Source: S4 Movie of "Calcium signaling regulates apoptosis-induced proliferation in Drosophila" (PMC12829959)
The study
The authors study how dying cells signal for proliferation in Drosophila larval eye imaginal discs. They use "undead" tissue: ey-Gal4 drives the pro-apoptotic gene hid together with p35, which blocks effector caspases but not the initiator caspase Dronc, so the cells do not complete apoptosis. They test what cytosolic calcium does in this tissue.

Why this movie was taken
It is the mock RNAi control (ey>hid,p35 plus Luciferase RNAi, labelled EHP + mock) for movies in which candidate genes are knocked down or mutated. A third-instar eye disc was dissected and filmed ex vivo in saline by confocal microscopy. It expresses UAS-GCaMP6s, a cytosolic calcium reporter that is brighter when calcium is higher. Single panel, one optical layer, 600 frames at 1 s intervals (10 min). The colours are not explained; they look like an intensity scale from blue (low) to red (high). No clock, scale bar or region labels are visible, and the ey-Gal4 domain is not marked.

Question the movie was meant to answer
How does the GCaMP6s signal behave over time in undead discs with control RNAi, and where in the disc?

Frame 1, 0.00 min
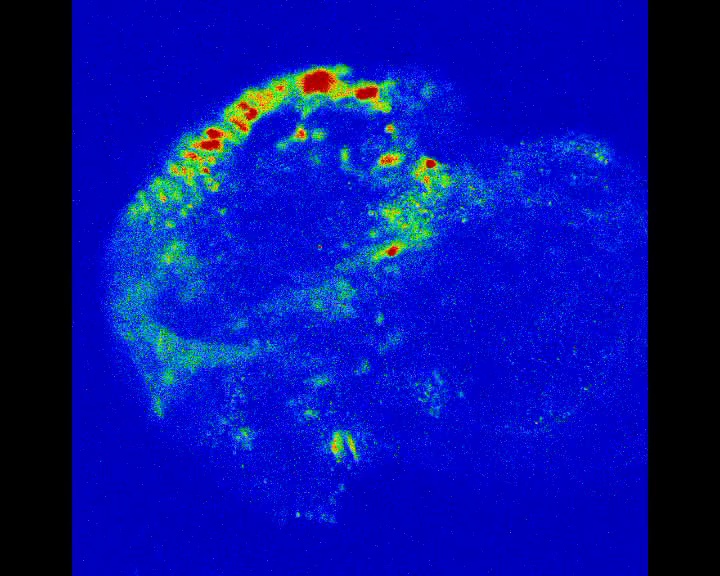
The undead eye disc is a folded epithelial sac whose cells receive the death signal from hid but cannot finish dying, because p35 blocks the effector caspases while the initiator Dronc stays active. From earlier work, Dronc in such tissue promotes Duox-dependent production of reactive oxygen species, hemocyte recruitment and JNK signalling, which drive neighbours to overgrow. Duox has calcium-binding EF hands, so cytosolic calcium is a plausible link in this chain. Cells normally keep cytosolic calcium very low by pumping it into the ER and out of the cell; IP3 receptors or plasma-membrane channels can raise it briefly, and in other discs gap junctions pass the rise between cells. This control asks what undead cells do with all candidate genes intact.

At the start calcium is already uneven. Cells along one curved margin of the disc form a nearly continuous band of high GCaMP6s signal with several cell-sized or larger peaks, and a second cluster lies across the dim interior, with isolated bright cells elsewhere. The rest of the margin and a fold are moderate. Dim areas may be low in calcium, lack the reporter or lie outside the optical layer, and one frame cannot separate sustained elevation from brief spikes.

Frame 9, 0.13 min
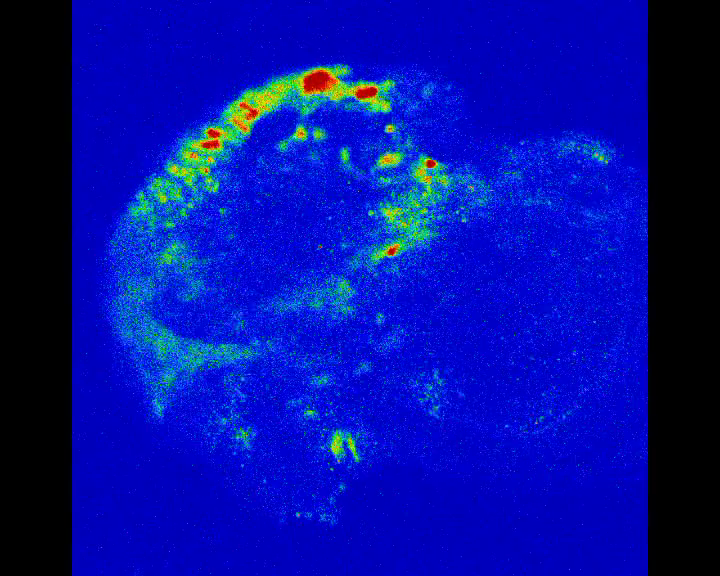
The undead cells hold their calcium pattern steady over these eight seconds: the high margin band, the cluster across the dim interior and the isolated bright cells all stay in place, with no dim cell lighting up and no wave passing to neighbours. The GCaMP6s signal does fall by about a tenth, but it does so across bright and dim tissue together, as bleaching of the reporter would; a real drop in calcium in every cell at once is less likely.

GCaMP6s generally loses its signal within a few seconds once calcium falls, so these cells are not catching a spike of a second or two. Their calcium is either held up, probably by continued release or entry balancing the pumps, or is in a slower transient; in wing discs such events can last tens of seconds. More reporter in some cells could also contribute to the fixed differences. The brightest cells may be at the top of the display scale, which would hide small changes within them.

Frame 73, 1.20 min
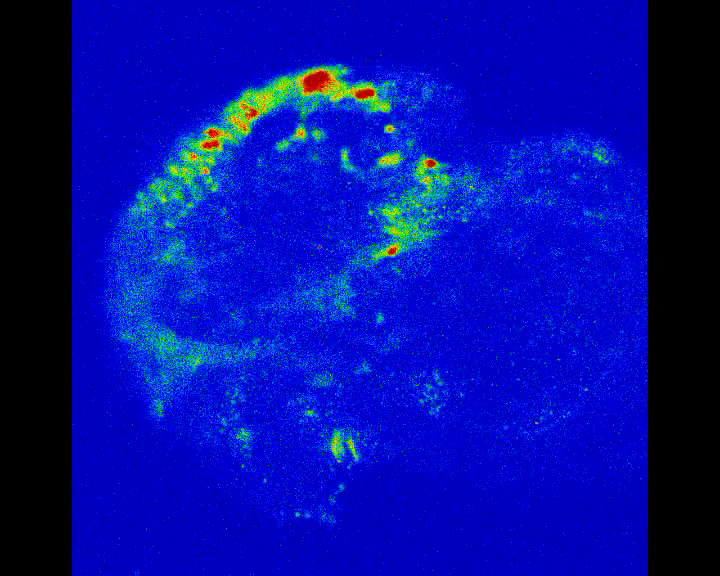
The strongly signalling undead cells keep their calcium high for more than a minute. The margin band, its peaks and the cluster across the dim interior persist, which makes the slower transient of tens of seconds suggested earlier unlikely for them. Sustained release or entry, offset by the pumps, fits better, though high reporter levels could still contribute.

On top of this, several cell-sized sites fire brief transients. The clearest is a patch in the dim tissue beyond the fold, whose GCaMP6s signal more than doubles by about 0.35 min, stays above half of that rise for 18 seconds and is back near its starting level by 0.85 min. Tissue where the fold meets the margin then fires for a similar time, from 0.82 to 1.12 min. Inside the cluster, cells just above its lower peak flash for about 10 seconds near 0.72 min and rise again from 1.04 min, so even the high region contains cells that pulse. These events outlast the sensor's decay. ER release through IP3 or ryanodine receptors, then clearance by the pumps, is a likely cause, but channel entry would look the same. The tissue around each site does not follow, so there is no sign of gap-junction spread, and some dim tissue clearly carries reporter and can respond.

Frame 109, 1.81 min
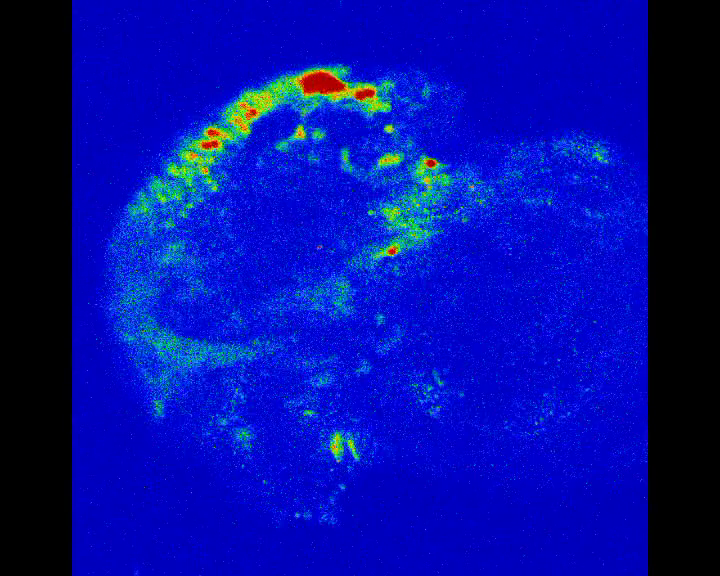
Single cells or small groups of undead cells now fire separate calcium pulses on top of the sustained pattern. Beyond the fold, one of a pair of elongated bright cells rises sharply from 1.20 min, peaks at about 1.3 min and then falls gradually, losing half its rise by about 1.64 min and still slightly raised at 1.81 min, while its partner barely changes. Two spots along the fold flare for about 15 seconds around 1.30 min. The corner of the patch below the interior cluster more than doubles its signal between 1.20 and 1.56 min, and the cluster cells just above the lower peak finish the second rise begun earlier.

These sites lie far apart and start within about 15 seconds of each other, yet the tissue between them stays quiet and no front joins them. Separate local triggers, probably ER release or channel entry, remain likelier than a wave; with this many active sites, some will coincide by chance.

In the margin band, the largest peak spreads along the margin toward the next peak from 1.61 min and remains broad at 1.81 min. An adjoining cell has probably raised its calcium, perhaps through gap junctions, though display saturation hides whether the original cells rose too. Sustained elevation therefore does not mean the band is static.

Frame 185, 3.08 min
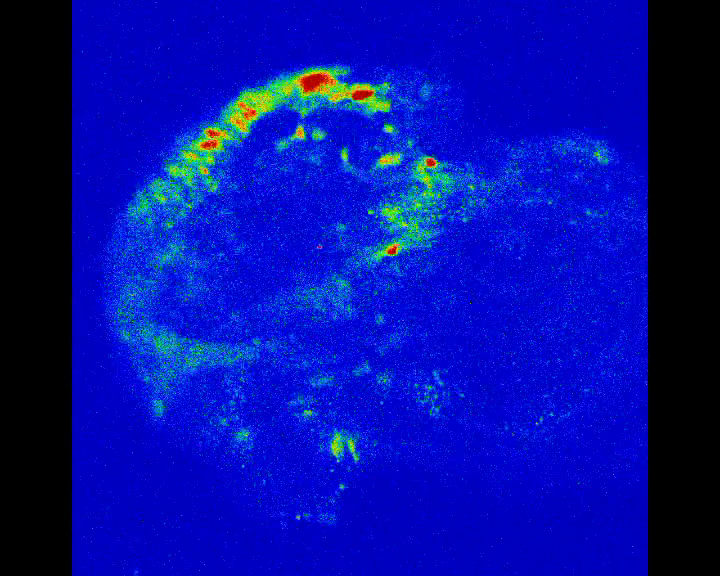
The undead cells return to their sustained pattern in the largest margin peak, so the spread there was a pulse rather than a lasting gain. By 1.96 min the calcium rise that reached toward the neighbouring peak has receded, and it does not return. It lasted roughly 14 seconds at half height, similar to the pulses beyond the fold. An adjoining cell probably released or admitted calcium and its pumps then cleared it, while the peak itself stayed high. Cells with sustained calcium and cells that pulse can thus sit side by side.

The band fires again elsewhere: at its end nearest the cluster, a small group about doubles its signal between 2.51 and 2.86 min and then recovers.

In the dim tissue, a small patch beyond the fold brightens modestly around 2.22 min and fades by about 2.44 min without recruiting its surroundings. Two fainter sites, one beside the interior cluster and one beyond the fold, have been raised since about 2.7 min. The first dips and then peaks again at 3.11 min, and the second is also still up. Such stuttering suggests repeated small bouts of release or entry before the pumps catch up. The paired elongated cells show no second pulse, so there is no sign of regular oscillation there.

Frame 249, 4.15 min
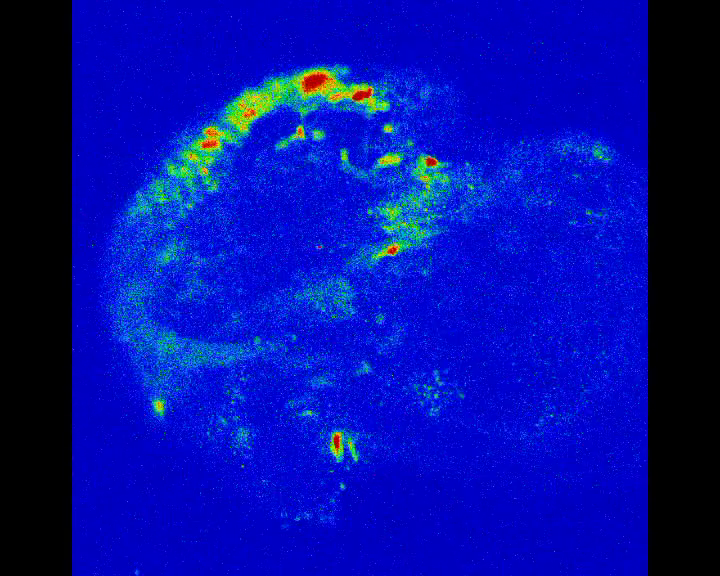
The undead disc starts new calcium pulses in the margin band and in the dim tissue. Between the band's largest peak and the next one on the side away from the cluster, cells raise an already high signal by about half from 3.01 to 3.53 min. A group just inside them pulses from 3.86 to 4.13 min while the first stays at rest. The band is thus made of cells that fire separately on top of sustained calcium.

A cell-sized spot at the disc edge, where the fold ends, is faint through 3.61 min, jumps at about 3.71 min and is still up at 4.15 min. One of the paired elongated cells beyond the fold rises sharply from 3.88 min and stays high, while its partner changes little. It is in the same position as the cell that fired around 1.3 min, so it can fire again after more than two minutes, which would fit refilling of its ER store and recovery of release channels, or repeated channel opening. Two pulses do not establish a rhythm. The faint site beyond the fold rises a second time, for about 40 seconds until 3.93 min.

These sites are far apart and tissue between them stays dim, so local triggers remain likelier than a travelling wave. The spot beside the cluster is at rest by 3.24 min.

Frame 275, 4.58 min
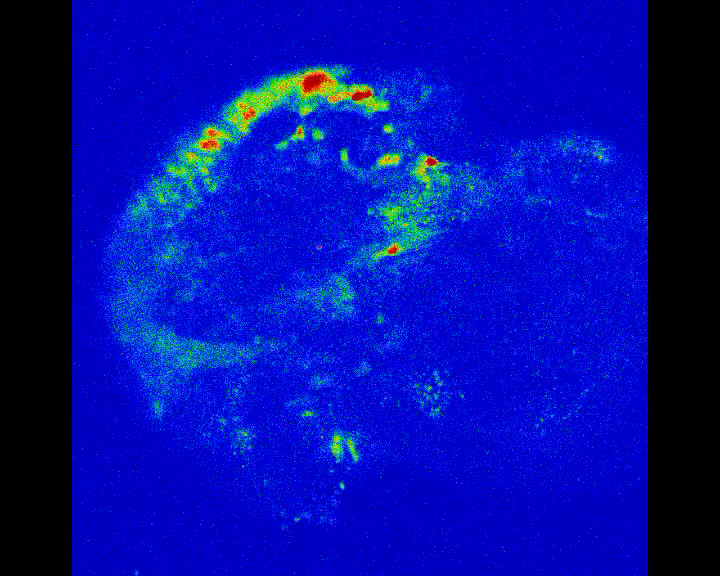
Both pulsing sites in the undead disc now clear their calcium while others fire. The elongated cell beyond the fold starts to fall by 4.18 min and is back near rest by about 4.31 min. This pulse was a 20-second plateau with a quick end, whereas the earlier one in the same place peaked early and faded over half a minute, so its release or entry does not shut off in a fixed way. The spot at the disc edge holds its plateau until about 4.28 min and then falls within about 8 seconds, after a pulse of some 40 seconds. The quick falls suggest that release or entry stops abruptly and pumps clear what remains.

A bright, hook-shaped cell inside the disc, below the margin band, fires the sharpest pulse so far: its signal nearly triples and returns within about 13 seconds, from 4.20 to 4.41 min. The margin cells that pulsed at 3.01 min fire again from 4.16 min, rising by more than half, and are still falling at 4.58 min. One side of the patch below the interior cluster nearly doubles from about 4.30 min and is weakening at 4.58 min. The tissue around each site does not follow. The main margin peaks and the cluster's lower peak stay high, so pulses come and go beside cells that remain elevated.

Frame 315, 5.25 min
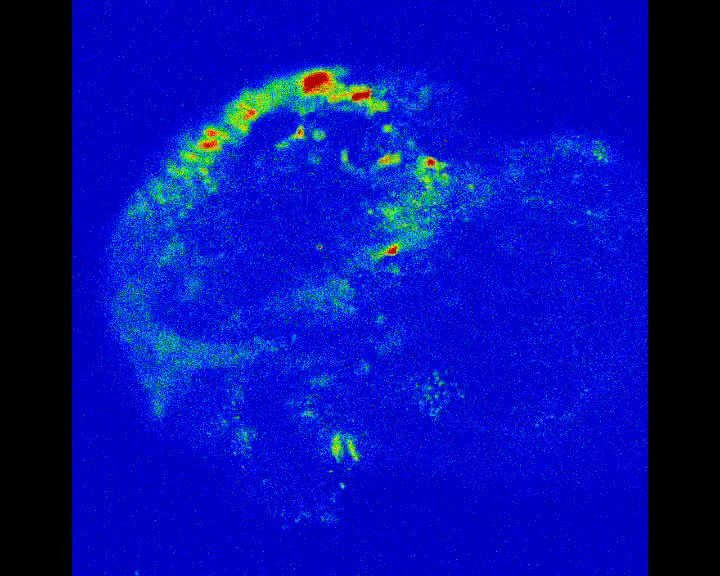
The undead disc keeps firing local calcium pulses through these 40 seconds, although most are smaller than the earlier ones. Beside the cluster's uppermost peak, the signal nearly doubles around 4.68 min and is back near rest by 5.02 min. The patch below the cluster, which was weakening, rises a second time around 4.75 min before clearing by about 5.0 min. Margin cells beside the largest peak finish their own pulse by 4.77 min, and a small site on the band's inner side fires for about 16 seconds around 4.6 min. Each event stays within a cell or small group.

The paired elongated cells now reverse roles. The partner that stayed steady during both earlier pulses brightens by about a quarter at 5.02 min, with a rapid rise and a slower fall, while the cell that fired before stays at rest. Both cells can therefore respond, but not together, which argues against strong coupling between them.

The main margin peaks and the cluster's lower peak keep their high signal, apart from a slow dimming across the disc that bleaching would explain. Continued release or entry balanced by the pumps still fits these cells, as does high reporter expression. The spot at the disc edge does not flare again.

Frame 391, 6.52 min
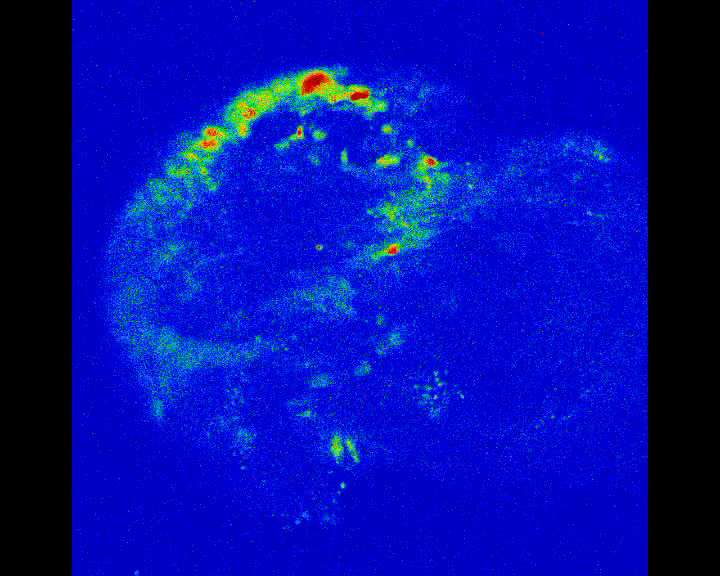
The undead disc fires one of its larger pulses in tissue that had been dim. Between the interior patch and the paired elongated cells, one site steps up at about 5.37 min to nearly twice its resting signal and holds there. A second spot nearby then fires from 5.43 to 5.77 min. Near the end of that pulse the first site surges to more than three times its resting level at 5.77 min, drops quickly, and then holds a partial elevation that is still present at 6.52 min. The tissue does not shift at this time and the rest of the area stays dim, so the signal is a local calcium rise. Continued low-level release or entry after the surge would explain the slow tail. The two sites overlap, so one may influence the other, but separate triggers explain them equally well.

Other groups fire briefly too. The end of the margin band nearest the cluster pulses from 5.60 to 5.90 min, and the margin cells beside the largest peak rise weakly from 6.29 to 6.64 min, at the place that fired at 3.01 and 4.16 min. The uneven gaps speak against a fixed rhythm. The paired elongated cells stay moderate. The main margin peaks and the cluster's lower peak remain high, so the sustained state and the transients still coexist.

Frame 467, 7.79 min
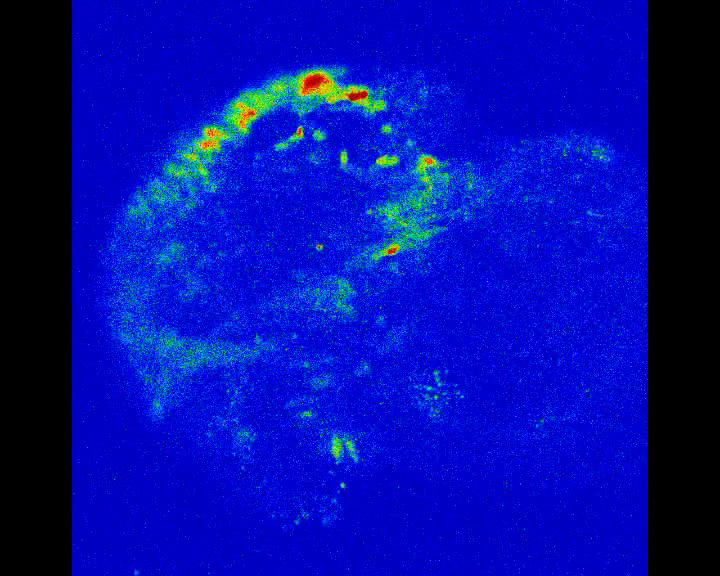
The undead disc goes on firing local calcium pulses, and the site left partly raised now clears. In the dim tissue between the interior patch and the paired elongated cells, that site brightens slightly once more around 6.74 min and is at rest by 6.94 min, about 90 seconds after its first step. A cell that released or admitted calcium in several bouts before its pumps caught up would behave this way.

The cluster also fires. Cells in its upper part rise slowly from about 6.64 min, double their signal by 7.11 min and recover by about 7.6 min, and a smaller site in its middle flashes for 14 seconds around 7.32 min. The patch where the fold meets the margin flares from 7.14 to 7.56 min and nearly doubles its signal. It is the same place that fired around 1.0 min, so this tissue too can fire again, after a gap of six minutes. A thin spot in the gap between the patch and the fold fires weakly near 7.34 min. Several of these peaks nearly coincide although the sites are far apart, but no front links them and chance overlap is enough to explain it.

The main margin peaks and the cluster's lower peak stay high, while the cluster's uppermost peak continues a steady dimming that began minutes ago.

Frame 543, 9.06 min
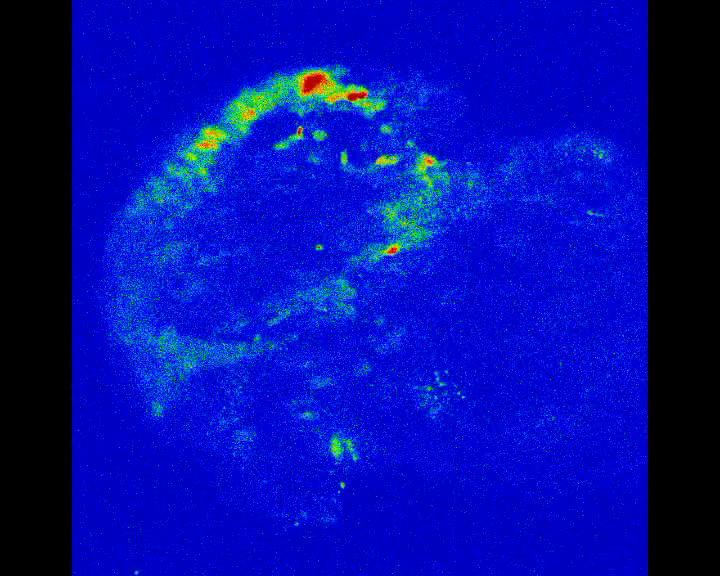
The undead cells between the patch below the interior cluster and the fold now raise their GCaMP6s signal along a thin, broken strip. The part nearest the fold brightens at about 7.9 min and stays raised. The part nearer the patch rises from about 8.15 min, peaks twice, near 8.34 and 8.56 min, and then settles above its starting level. The peaks rise and fall within seconds, so they are real calcium pulses, probably in elongated cells. The lasting elevation beneath them could be prolonged low-level release or entry, but a slight tissue shift bringing a thin layer into the optical plane would look the same. There is no steadily advancing front, so I would not call this a wave.

Other sites fire on their own. The lower edge of the patch pulses around 7.9 min, and one of its corners does so from 8.43 to 8.76 min. In the cluster, cells just above the lower peak nearly double their signal from 8.63 to 8.93 min, close to where it flashed near the start of the movie.

The largest margin peak does not grow, while the next peak on the side away from the cluster fades by about a tenth. The paired elongated cells have fired no clear pulse for more than three minutes, weakening any case for regular oscillation.

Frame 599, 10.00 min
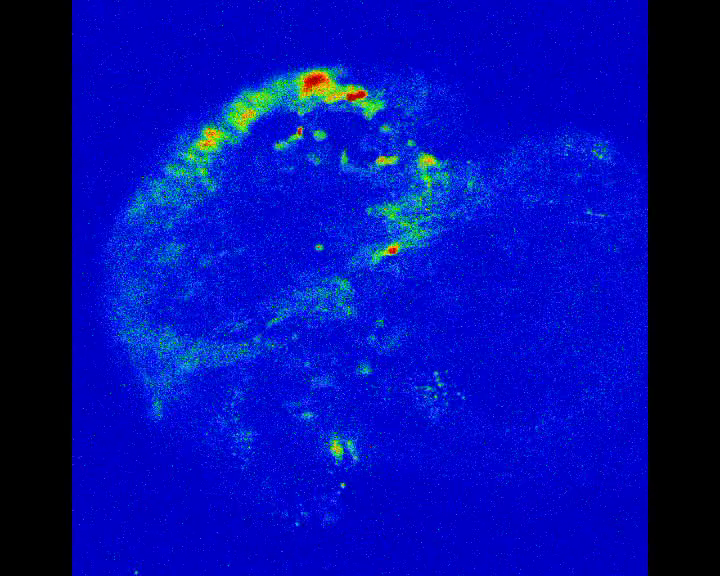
The undead disc ends the ten minutes with the same sustained high regions it began with, the margin band and most of the interior cluster, and with small local rises elsewhere. The whole disc is dimmer than at the start by about a third, most simply through bleaching. Of the paired elongated cells, the one that fired around 1.3 and 3.9 min rises modestly from about 9.65 min, peaks near 9.9 min and is slipping by 10.00 min, while its partner stays moderate. As a third pulse it is much weaker and comes more than five minutes after the second, which again argues for irregular triggering. Two spots in the dim tissue between the patch and this pair also brighten late, without a front joining them.

The streaks between patch and fold persist, and a cell-sized part of them close to the patch doubles its signal for about 12 seconds around 9.3 min. The strip therefore contains cells that fire, even if a tissue shift helped to bring it into view.

With the candidate genes intact, undead tissue thus shows sustained, localized signal plus frequent sporadic pulses, but no disc-wide wave. Whether the sustained signal is Dronc-dependent, or partly reflects reporter level, needs the comparison movies.

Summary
Undead eye-disc cells have active Dronc, but p35 stops them completing apoptosis. Dronc is known to drive Duox-dependent reactive oxygen species (PMC9754590), and in wounded fly embryos a calcium flash activates Duox (PMC3629559), so calcium is a plausible link. Cytosolic calcium reflects ER release and channel entry, opposed by pumps. Throughout the ten minutes, cells in one margin band and a cluster across the dim interior kept a high GCaMP6s signal, while the whole disc dimmed by about a third. Single cells or small groups pulsed throughout, mostly for about 10 to 40 seconds. They lay in dim tissue (beyond the fold from 0.27 min; between the interior patch and the elongated cells, 5.37–6.87 min), at the disc edge (3.71–4.38 min), in one elongated cell (from 1.20 and 3.88 min, weakly from 9.65 min) and where fold meets margin (0.82–1.12 and 7.14–7.56 min). The high regions pulsed too: the margin band at 1.61–1.96, 2.51–2.86, 3.01–3.53 and 4.16–4.77 min, and the cluster near 1.2, 4.7, 7.1 and 8.7 min. No wave crossed the disc.

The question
With control RNAi, the GCaMP6s signal is sustained in the margin band and interior cluster, with irregular local pulses both there and in the fold and dim tissue. The movie answers this partly. Frames at 0.00, 4.58 and 10.00 min show the lasting pattern, 1.74 min the spread within the band, and 1.30, 4.00, 4.26 and 5.77 min the clearest pulses. The movie cannot name the regions, since the ey-Gal4 domain and axes are unmarked, or separate high calcium from high reporter level. One optical layer and display saturation hide some events. On its own it cannot show that hid or Dronc causes the pattern. The companion movies point that way: the ey-Gal4 and ey>p35 discs show weaker margin signal and few pulses, the ey>hid,p35 disc resembles this one, and the dronc RNAi disc is dim with no comparable pulses. Each is a single disc, and some margin signal exists without hid.

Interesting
1. The two elongated cells fire independently. One pulses strongly at about 1.3 and 3.9 min while its partner barely changes; the partner pulses weakly at 5.02 min while the first rests. They may be poorly coupled, or differ in calcium stores or receptors. I am fairly sure of the independence. A membrane marker, with knockdown of innexin or ER release channels, would test the cause.

2. Cells with sustained signal lie beside tissue that rises and clears within seconds, and one margin site fires at least three times at uneven intervals (3.01, 4.16 and 6.29 min). This could mark different stages of the undead state. I am sure of the pulses but not of their cause. A ratiometric calcium reporter, followed by Dronc-activity and JNK staining in the same disc, would test it.

3. The margin peaks and the cluster's uppermost peak weaken steadily to 10.00 min. Control discs dim by as much or more, so bleaching probably explains most of it, though the unevenness leaves room for focus drift, saturation or falling calcium in some cells. Z-stacks with a co-expressed calcium-insensitive fluorophore would test it.

